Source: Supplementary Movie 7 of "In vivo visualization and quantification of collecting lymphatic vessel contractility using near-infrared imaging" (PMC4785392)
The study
The authors surgically expose the collecting lymphatic vessel on the inside of the flank skin of deeply anaesthetised mice, infuse a near-infrared tracer into the inguinal lymph node, and film the vessel to measure its spontaneous contractions and test compounds applied to it.

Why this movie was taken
It is one of a series in which vehicle (0.1% DMSO) or prostaglandin F2α (PGF2α) at different concentrations is dropped onto the exposed vessel. Here 40 µL of 10 µmol/L PGF2α is added at 2 min on the printed clock; the time before is the baseline. The single grey panel shows near-infrared fluorescence of P20D680, a PEG-based tracer carried inside the vessel, so signal marks the lumen and not the wall. The mouse strain for this movie is not stated. Stereomicroscope, 63× magnification, recorded at 2.5 frames/s for about 8 min, displayed at 30× normal speed. Clock in h:min:s; scale bar 200 µm.

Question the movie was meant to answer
Do the vessel's contractions, width or tracer signal change after the compound is added, and if so how and when?

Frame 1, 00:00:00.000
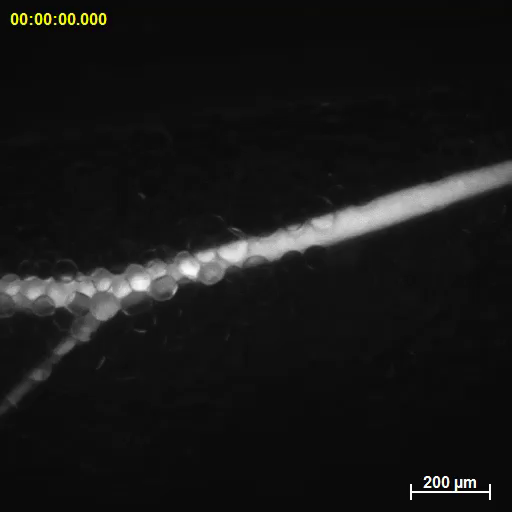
A collecting lymphatic carries lymph away from the inguinal node, and here its lumen is full of P20D680, forming a continuous tube roughly 80 µm wide along its bare stretch. A thinner tributary or branch, also carrying tracer, meets it where round cells, almost certainly perivascular adipocytes, crowd the vessel. Their lipid droplets probably act as small lenses, so a bright disc means that filled lumen lies behind the cell, not that the cell has taken up tracer. The bare segment is the better place to read width itself.

The wall is unlabelled. In collecting lymphatics generally, endothelium is wrapped by lymphatic muscle cells that fire pacemaker-driven action potentials. Calcium entry spreads through the coupled muscle and squeezes the lumen, while one-way valves turn each squeeze into forward flow. Stretch, nitric oxide and prostanoids tune rate, strength and tone. PGF2α, through its Gq-coupled FP receptor, would be expected to raise muscle calcium, but whether that changes pumping, sustained tone or both here is what the drop at 2 min will test.

For now the vessel is untreated. The bare stretch is wide and evenly filled, but several adipocytes along the branch-facing edge of the trunk are dark, so the lumen may not reach behind them. The covered segment could therefore be squeezed or still refilling; one frame cannot show whether the vessel is at rest.

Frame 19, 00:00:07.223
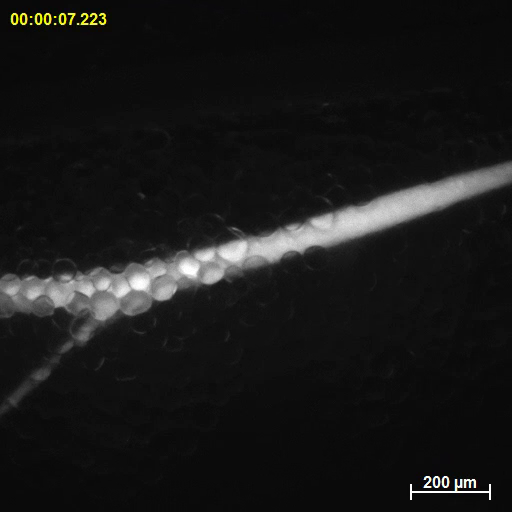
The lymphatic finishes relaxing from a squeeze that must have begun before the recording, then settles into a filled rest. In the first two seconds the dark adipocytes along the covered segment become backlit as the P20D680-filled lumen spreads back behind them, and the adjoining bare segment widens by about a fifth. The middle of the bare stretch widens only slightly, and the far end barely changes. The thin branch fades and narrows over the same two seconds, so lymph may be draining from it as the trunk refills, although flow direction isn't visible.

After about 3 s the lumen changes little, approaching its full resting width. The lymphatic muscle is presumably between action potentials, with calcium cleared and only resting tone held against the filling pressure.

The vessel is therefore already pumping when filming starts, before any compound. The opening image is less well resolved, but lumen width, adipocyte backlight and branch signal change together over several frames, which blur alone would not produce. Steady width afterwards says little about flow, because lymph can pass through an evenly labelled lumen without changing its signal.

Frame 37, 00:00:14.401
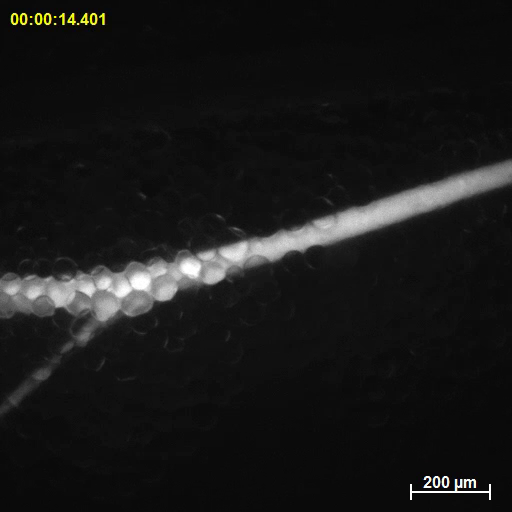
The lymphatic now makes its first complete visible contraction, and it is spontaneous because no PGF2α has been added yet. The bare segment stays wide until at least 12.8 s, then by 14.4 s most of it has narrowed by roughly 15%, with no isolated pinch. This suggests that excitation spread quickly through coupled lymphatic muscle there, although the beat's direction cannot be read. The far end does not narrow; it begins to widen slightly, probably because it receives lymph pushed out of its neighbour.

Underneath, an action potential has probably let calcium in through voltage-gated channels and driven actomyosin shortening. The lumen stays continuous and full of P20D680, so this is a partial squeeze that displaces some lymph. Adipocytes flanking the narrowed segment lose much of their backlighting as the tracer column withdraws, which supports real narrowing over tracer dilution. Adipocytes nearer the branch stay lit, so the covered segment has not yet narrowed, and the thin branch has hardly changed.

The vessel is therefore contractile at baseline. Whether it is still tightening or already relaxing is unresolved.

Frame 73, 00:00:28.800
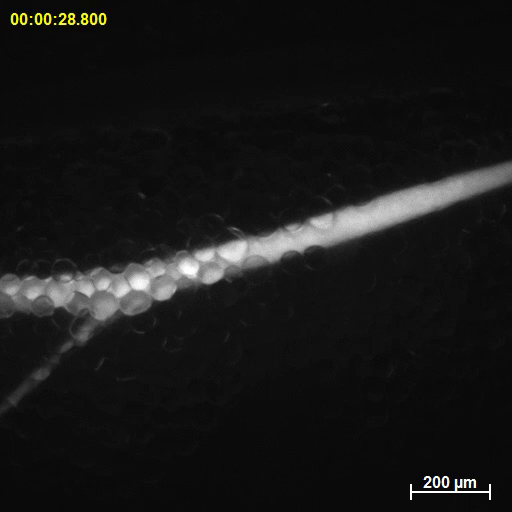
The contraction deepens and then relaxes in the adipocyte-covered segment near the branch. Adipocytes along its branch-facing edge are still backlit at 14.4 s, some briefly brighter than before, then go largely dark by 16.8 s as the P20D680-filled lumen withdraws from behind them. They stay dark through 19.2 s and brighten again between 21.6 and 24.0 s. This segment therefore narrows about 1.5 s after the bare stretch. Contraction waves in mouse lymphatics elsewhere travel at 8–10 mm/s (PMC7600536) and would cross this field in about 0.1 s, so the lag seems too long for conduction alone. The two segments may be separate lymphangions beating out of step, or lymph pushed out of the bare stretch may hold the covered lumen open at first.

The far end does the opposite of its neighbour, widening to a peak near 16 s and returning to its resting width by about 20 s. The branch also brightens and widens while the covered segment is squeezed, then shrinks back as it refills. Both are probably filled passively by displaced lymph, although flow direction isn't directly visible.

Relaxation presumably follows calcium removal from the muscle. By about 28 s the bare stretch is back to its full resting width.

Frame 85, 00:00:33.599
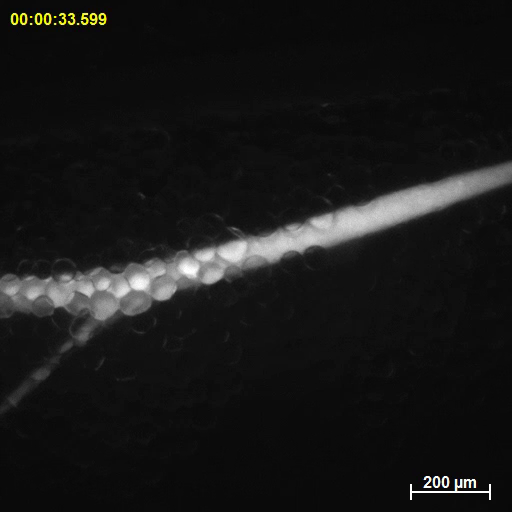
The lymphatic rests between beats for these five seconds. The bare stretch holds its width and P20D680 signal, the adipocytes over the covered segment stay backlit, and the thin branch stays narrow and dim, with no sign of new lymph being pushed into it. The lymphatic muscle has therefore probably finished relaxing from the first contraction and is holding resting tone while its pacemaker depolarises slowly towards the next action potential.

The far end of the bare stretch is narrower than the middle and does not change. It had the same width before the contraction, so the taper is its resting state; a steady difference in local tone or filling, or the vessel's own shape, would explain it. This plateau is a useful untreated reference for resting width, but one complete beat so far is not enough to give a baseline rate.

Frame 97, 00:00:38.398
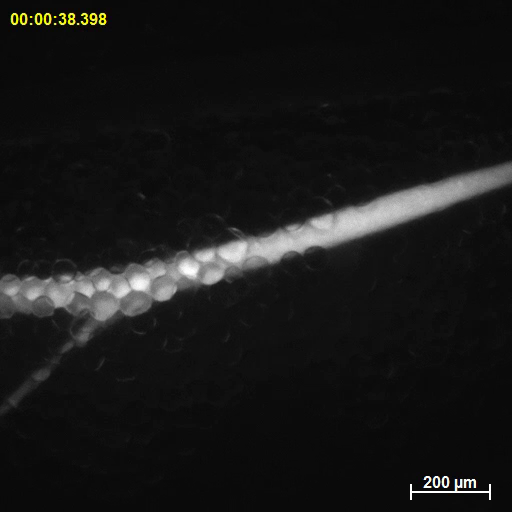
The lymphatic stays at rest, with no second contraction. The bare stretch keeps its width and P20D680 signal, adipocytes over the covered segment remain backlit, and the thin branch stays narrow and dim. Any slight difference at the tapered far end is too small to call a beat.

About 24 s have now passed since the first narrowing appeared, so this pause is already longer than the contraction and its recovery. The first beat took several seconds to squeeze and relax, so a similar one could hardly have been missed here. The lymphatic muscle is probably still below firing threshold, perhaps because filling pressure gives its pacemaker little stretch drive or because anaesthesia and exposure slow it; the tracer can't separate these. Such long untreated pauses mean that a short silence after PGF2α would not by itself show inhibition.

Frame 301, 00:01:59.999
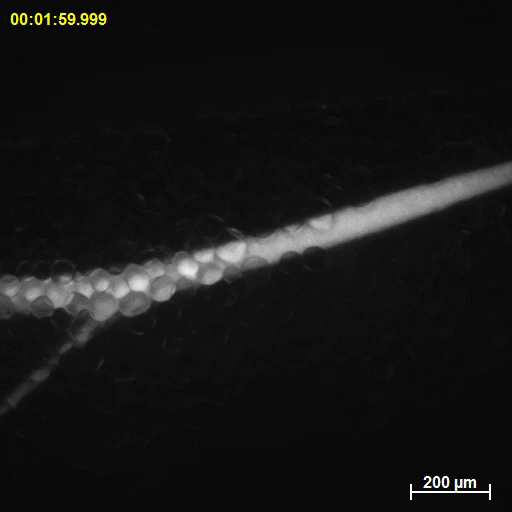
The untreated lymphatic beats four more times before the drop, with narrowing starting near 0:40, 1:00, 1:27 and 1:46. The intervals are about 26, 20, 26 and 19 s counting from the first beat, an average near 23 s with real natural irregularity. After each beat the bare stretch returns to its full resting width, so there is no sustained tone building up.

Every beat repeats one order. The bare stretch narrows first by about a sixth, and the covered segment follows roughly 1–2 s later. In the last beat, for example, the bare stretch is narrower by 1:47.2, the covered segment is most squeezed around 1:48.8–1:51.2 while the bare stretch is already re-widening, and refilling is nearly complete by 2:00. So steady a lag is much slower than conduction through coupled muscle. Separate lymphangions, slower covered muscle, or a covered lumen held open by lymph from its neighbour remain possible. The far end and branch swell with each squeeze and shrink as the trunk refills, which again fits passive displacement of lymph.

Contraction is faster than relaxation, as expected if calcium enters quickly and is cleared gradually. P20D680 at rest is about a tenth dimmer by 2:00 than at 0:38, from dilution or bleaching, so this late baseline is the better reference for drug effects.

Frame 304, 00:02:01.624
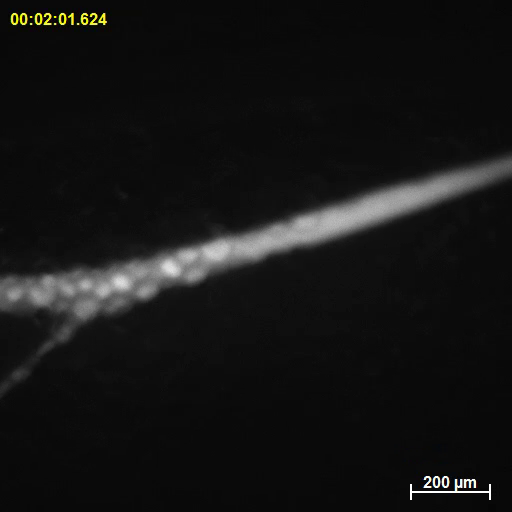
The PGF2α drop has evidently just reached the exposed vessel, but the lymphatic shows no clear contraction in the first 1.6 s. Added liquid would disturb the optical path and the loose tissue: by 2:00.8 the whole vessel is blurred, and by 2:01.6, as it partly sharpens, the trunk and its adipocytes have moved together by about 40 µm. The adipocytes keep their spacing, so this is passive displacement or refraction, not muscle shortening.

The bare stretch stays broad and continuously filled with P20D680. Adipocytes over the covered segment are still backlit, and the branch does not brighten as it did during earlier squeezes. The lost rims and softer signal mean defocus, not leakage or adipocyte change, and make small width changes unreadable.

PGF2α probably still has to diffuse through fluid and adventitia before FP receptors can raise muscle calcium. The liquid's mechanical push or temperature could also affect pacemaking, so an immediate beat would not by itself prove a prostaglandin effect.

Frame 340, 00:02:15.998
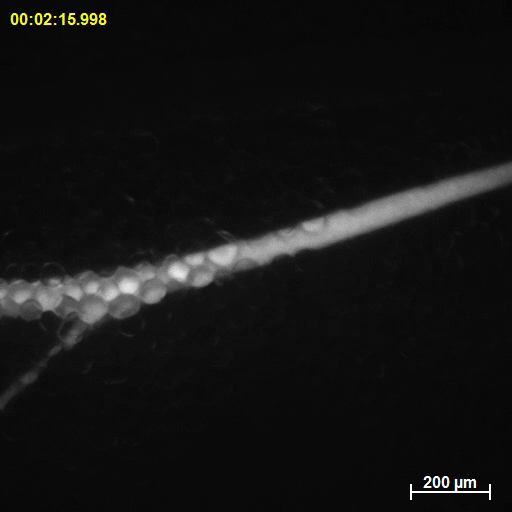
The lymphatic fires its first visible contraction after the PGF2α drop and relaxes from it. The bare stretch is still broad at 2:03.2, then by 2:06.4 its P20D680 column has narrowed by roughly a quarter to a third along most of its length. It is already re-widening at 2:08.0. Focus is also returning, which exaggerates the apparent narrowing, but the re-widening with rims still sharp shows real muscle shortening and relaxation.

The covered segment hardly takes part: its branch-facing adipocytes stay backlit, and the branch shows no clear surge. Excitation may have failed to spread there, or that muscle shortened too weakly to withdraw tracer from behind the adipocytes.

Refilling levels off from about 2:11, with the bare stretch roughly 5–10% narrower than before the drop although the adipocytes keep their spacing. Resting tone may therefore have begun to rise slightly, or the added liquid may have changed filling; there is no strong sustained constriction so far.

The beat starts about 18 s after the last one, within the untreated range. Early FP-receptor calcium signalling could have triggered it, but so could fluid disturbance or ordinary pacemaking.

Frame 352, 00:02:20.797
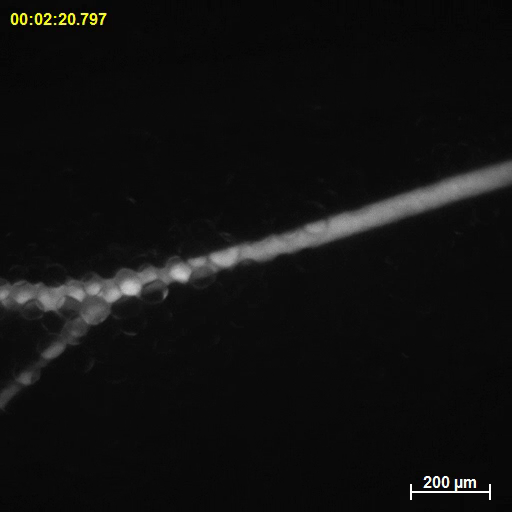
The lymphatic contracts again about 13 s after the previous onset, shorter than any untreated interval, and this time both trunk segments take part. By 2:17.6 the bare P20D680 column is narrowing and the branch-facing adipocytes over the covered segment are already losing their backlight. The squeeze deepens by 2:19.2 to a narrower lumen than any untreated beat reached. At 2:20.8 the bare stretch has begun to re-widen slightly while those adipocytes stay dark, repeating the slower relaxation seen before PGF2α.

The weak covered response in the preceding beat was therefore transient, not lasting conduction failure. Before the drop the covered segment lagged by 1–2 s, whereas now the two narrow almost together, which favours one excitation spreading through coupled muscle. The branch progressively fills and brightens, fitting passive displacement of lymph, though its valves aren't visible.

PGF2α may be speeding pacemaking and strengthening shortening through FP-receptor calcium release, but one beat cannot exclude natural irregularity or the liquid's mechanical effect. The early re-widening suggests a phasic beat so far, without demonstrating a sustained rise in tone.

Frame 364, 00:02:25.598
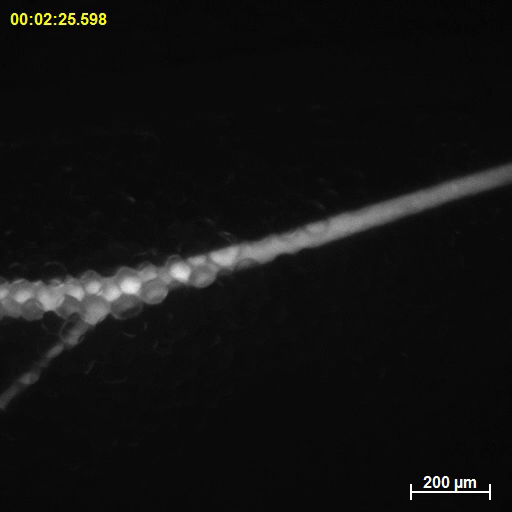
The covered segment relaxes and partly refills while the bare stretch narrows again, so the two are now out of phase. Branch-facing adipocytes begin regaining their backlight by 2:22.4 and are still brightening at 2:25.6, as P20D680-filled lumen spreads back behind them, but the lumen next to them reaches only about four-fifths of its resting width. The branch thins and dims over the same seconds, again consistent with displaced lymph draining back.

The bare stretch also stops short, re-widening by 2:22.4 to about four-fifths of its untreated width. It starts narrowing by 2:24.0 and is narrower again by 2:25.6, most clearly toward its far end, which has lost about a fifth. Its muscle has probably begun a new beat before the covered muscle is ready to follow, perhaps because the latter is still refractory. Alternatively, lymph may be shifting passively from the bare stretch into its relaxing neighbour.

If this is a beat, it starts only about 7 s after the last onset. That strengthens the case for faster pacemaking after PGF2α, though the liquid's mechanical effect remains possible. Relaxation cut short in both segments suggests that tone is starting to rise, or that the beats now leave too little time to refill.

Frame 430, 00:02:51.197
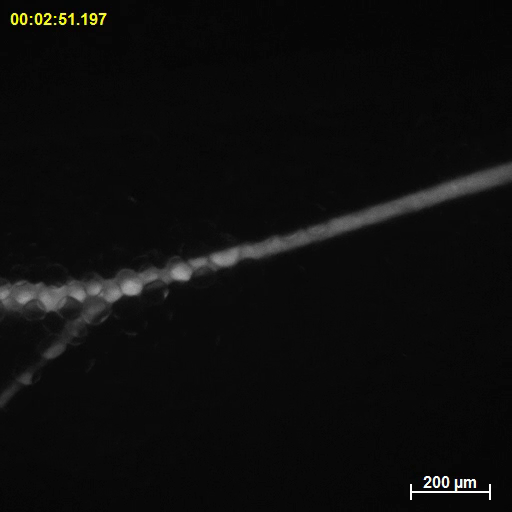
The lymphatic shifts from near-full relaxation between beats to sustained constriction with fast beats on top. The change sets in at about 2:28: the covered segment squeezes, slightly ahead of the bare stretch, and unlike in every earlier beat it does not refill. Its branch-facing adipocytes regain only weak backlight near 2:34 and stay dark through 2:51.2. The adjoining bare segment stays at about half its resting width, while the middle re-opens to about two-thirds at its fullest.

Beats continue. The bare stretch is fullest near 2:36.5 and 2:45 and narrow around 2:42–2:43 and again from 2:48, giving a cycle of about 8–9 s. Next to the adipocytes the strokes are small, because that lumen is already nearly closed down to its squeezed width. The far end keeps swelling when the middle narrows, probably receiving displaced lymph.

PGF2α acting through FP receptors could raise muscle calcium, explaining faster pacemaking, while Rho-kinase, which raises lymphatic tone without raising basal calcium in rat vessels (PMC3978029), could hold the constriction. Constriction outlasting individual beats makes a passing mechanical disturbance less likely. Dimmer P20D680 fits a thinner lymph column, with some dilution possible.

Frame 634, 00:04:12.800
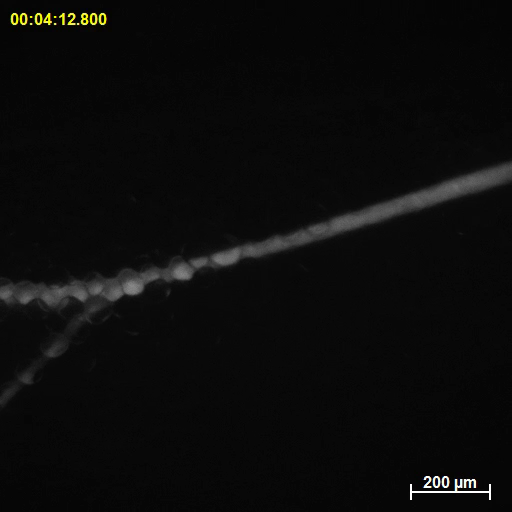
The lymphatic keeps raised tone two minutes after PGF2α, but the tightest phase is brief. It ends by about 3:12, when the middle of the bare stretch refills to roughly three-quarters of its resting width; the segment next to the adipocytes reaches only about two-thirds, and the branch-facing adipocytes stay mostly dark. Later beats refill to about the same level. This persistence strengthens the case for true constriction over passing disturbance. FP-receptor signalling could sustain it through continued calcium entry plus Rho-kinase sensitisation, though neither is visible.

The rhythm slows at the same time. Beats come 5–10 s apart until about 3:00, then start near 3:13, 3:25, 3:42, 3:56 and 4:09, some 11–18 s apart. Longer pauses give the lumen more time to fill, so part of the re-opening may follow from the slower rate.

The order of contraction is changing too. The bare stretch still narrows first at 3:13, but by 3:56 and 4:09 the covered segment and junction lead: the junction fades by 4:08.0 while the bare stretch is still wide, and the bare segment nearest the adipocytes narrows by 4:09.6. Meanwhile the outer branch brightens to 4:11.2, suggesting displaced lymph. P20D680 has faded more than the narrowing alone would suggest, so dilution or bleaching probably contributes.

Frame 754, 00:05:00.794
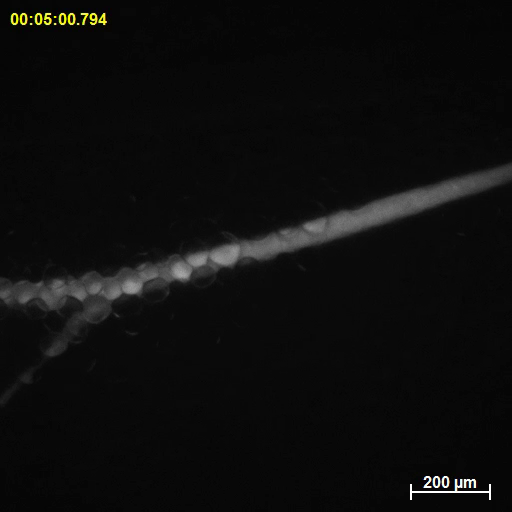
The lymphatic still beats every 13–15 s, and its filling between beats has settled at a plateau. By 5:00.8 the bare P20D680 column has refilled to roughly 60–65 µm, still short of about 80 µm, and several branch-facing adipocytes have regained faint backlight. That is only a little more than at 3:12 or 4:34, so the partial recovery has largely stopped rather than continuing. Some PGF2α-driven tone may persist, or the vessel may simply be receiving less lymph. Each beat is nevertheless strong: the bare segment nearest the adipocytes narrows by about a third, proportionally more than its neighbouring middle did before the drop.

The covered segment starts narrowing by 4:48.8, with the outer branch briefly brightening. The adjoining bare segment follows within about half a second and is narrowest around 4:52.0, while the middle toward the far end narrows about 1–1.5 s after the covered segment. The far end itself swells first and narrows only by about 4:54–4:57. This strengthens the earlier hint of spread from the junction. The lag is, however, far slower than the 8–10 mm/s reported for lymphatic contraction waves (PMC7600536), so the far end is probably held open by displaced lymph. Contraction takes about 3–4 s; refilling is slower.

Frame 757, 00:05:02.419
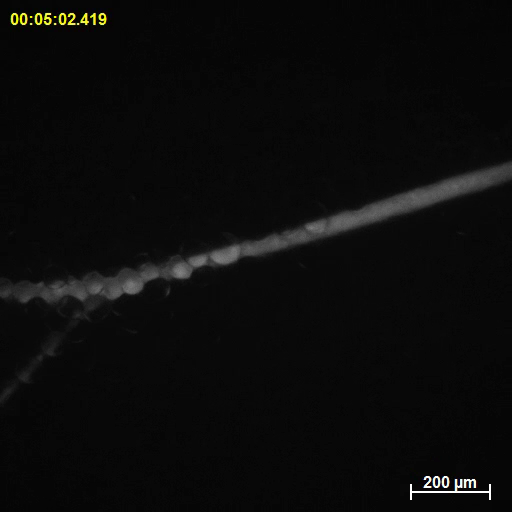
The lymphatic has started another beat, about 13 s after the previous onset, so the slower rhythm after PGF2α is holding. By 5:01.6 the junction and the base of the branch have dimmed and branch-facing adipocytes are losing the faint backlight they had regained, while the bare stretch has narrowed only slightly. By 5:02.4 the bare segment nearest the adipocytes has narrowed by nearly a third and the middle of the bare stretch by about a fifth, with its far end least affected.

This again favours spread from the junction. The lag along the trunk is about 1–1.5 s, much as in the previous beat, and still too long for electrical conduction alone. Muscle near the junction may simply be recruited first and push lymph outward, keeping the rest of the lumen open until it too contracts.

The branch base empties with the trunk while its outer part stays filled, so a purely passive view of the branch looks too simple: its base may contract too. P20D680 dims with narrowing, as expected from a thinner lymph column.

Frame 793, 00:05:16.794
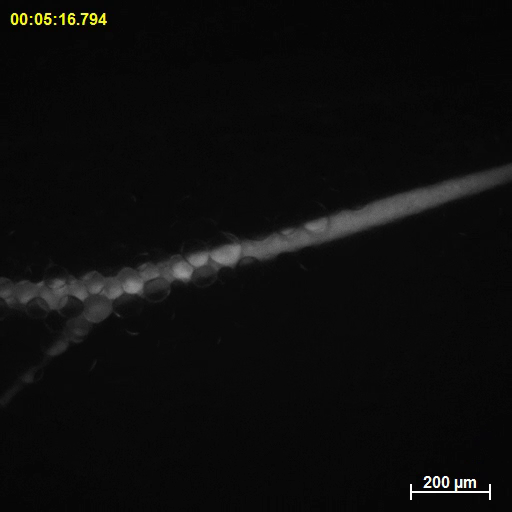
The lymphatic completes this beat and then refills without starting another. The squeeze peaks around 5:04.8, when the bare segment nearest the adipocytes is a thin, dim P20D680 column. The far end is still narrow at 5:07.2, while the middle starts re-widening by 5:09.6. Contraction therefore takes about 3–4 s and refilling roughly 7 s or more, again fitting quick calcium entry followed by slower clearance and relaxation.

By 5:14.4 the middle of the bare stretch is back near 60–65 µm, and branch-facing adipocytes regain partial backlight. It then holds, still short of about 80 µm, with the far end tapered and dimmer, so some tone or underfilling remains there. No new beat is clear some 15 s after the last onset, a slightly longer wait than before; the fast drive attributed to PGF2α may be fading, though natural variability could explain it.

The branch base refills with the trunk while its outer part thins, supporting base contraction and relaxation, with lymph probably shifting from the outer branch.

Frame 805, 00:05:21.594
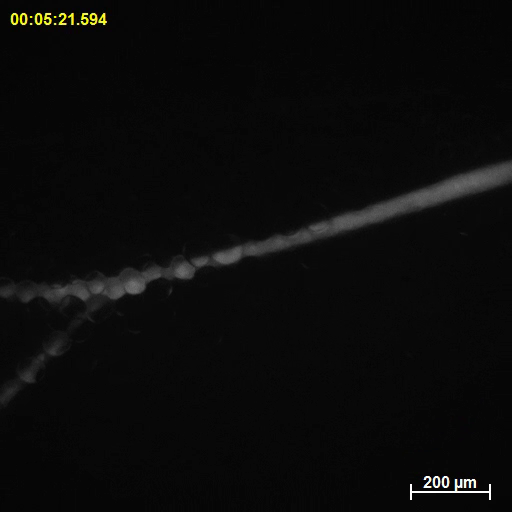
The lymphatic fires another beat after a longer rest, about 17–18 s after the previous onset, so the rhythm is slower than the recent 13–14 s cycles. This fits waning PGF2α drive, although one interval is weak evidence. The vessel is still filled at 5:18.4. By 5:19.2 the branch-facing adipocytes are losing their backlight, the branch base is dimming and the adjoining bare segment is narrowing. By 5:21.6 that segment and the middle of the bare stretch have lost about a third of their width.

The far end instead widens as the squeeze develops, from its tapered, dimmer state to a fuller P20D680 column, while the outer branch also brightens and widens. Contracting muscle around the junction is probably pushing lymph both ways, so net flow stays uncertain. This supports my suggestion that displaced lymph holds the far end open. It also makes underfilling a better explanation for the taper than fixed vessel shape. Whether excitation then reaches the far end isn't yet visible.

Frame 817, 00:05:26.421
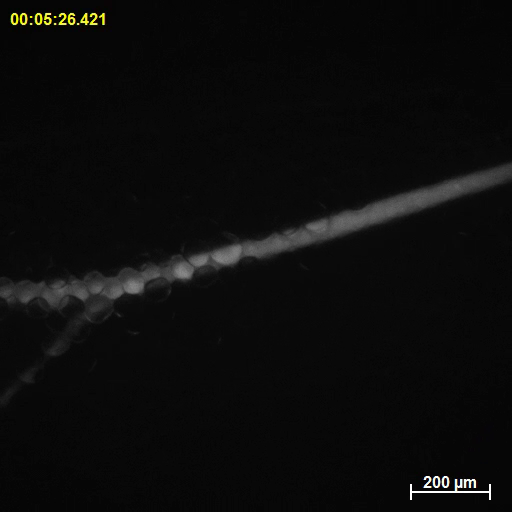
The lymphatic relaxes from this beat, and the segments that had squeezed fill again. The bare segment nearest the adipocytes is narrowest around 5:22.4, about 3 s after onset, and is re-widening by 5:24.0. By 5:26.4 the middle of the bare stretch is back to nearly 60 µm, and adipocytes near the junction regain faint backlight. Calcium is probably being cleared from the muscle there.

The far end does the opposite, staying full through 5:23.2 and then narrowing by about 15% as its neighbour refills. The outer branch also thins and dims while its base and the junction fill. Both changes could be displaced lymph draining back, in which case no closed valve separates these segments and some of the stroke is recycled. They could equally be lymph passing onward out of a receiving segment, or a delayed contraction of the far end itself. The far end swelled in the same way during untreated beats, so this exchange is not something PGF2α introduced. Refilling is still short of the original 80 µm, so some tone or underfilling persists.

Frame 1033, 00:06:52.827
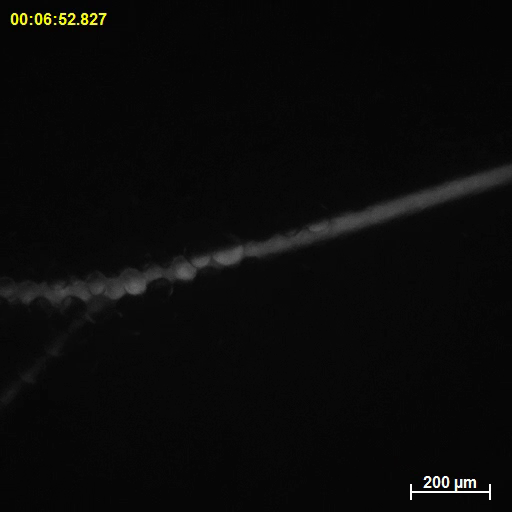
The lymphatic is still beating nearly five minutes after PGF2α, with a long filled phase and a strong squeeze. Since 5:26 it has started beats near 5:36, 5:53, 6:10, 6:27 and 6:46, so the cycle is now a steady 17–19 s. That is slower and more regular than two minutes earlier, but still shorter than the average untreated interval. The trunk is well filled from 6:38.4 to 6:45.6, near 65 µm at best, with branch-facing adipocytes faintly backlit. Tone or underfilling therefore looks unchanged since 5:26, without full return to about 80 µm.

The squeeze begins between 6:45.6 and 6:47.2, narrowing the covered and adjoining bare segments most by about 6:49.6; by 6:52.8 they are only starting to refill. The far end stays comparatively open, again probably receiving displaced lymph.

The branch gradually fills before this squeeze, so trunk displacement cannot be its only supply; inflow or shared filling pressure probably contributes. P20D680 is dimmer than at 5:26 even at similar width, favouring gradual dilution or bleaching over constriction alone.

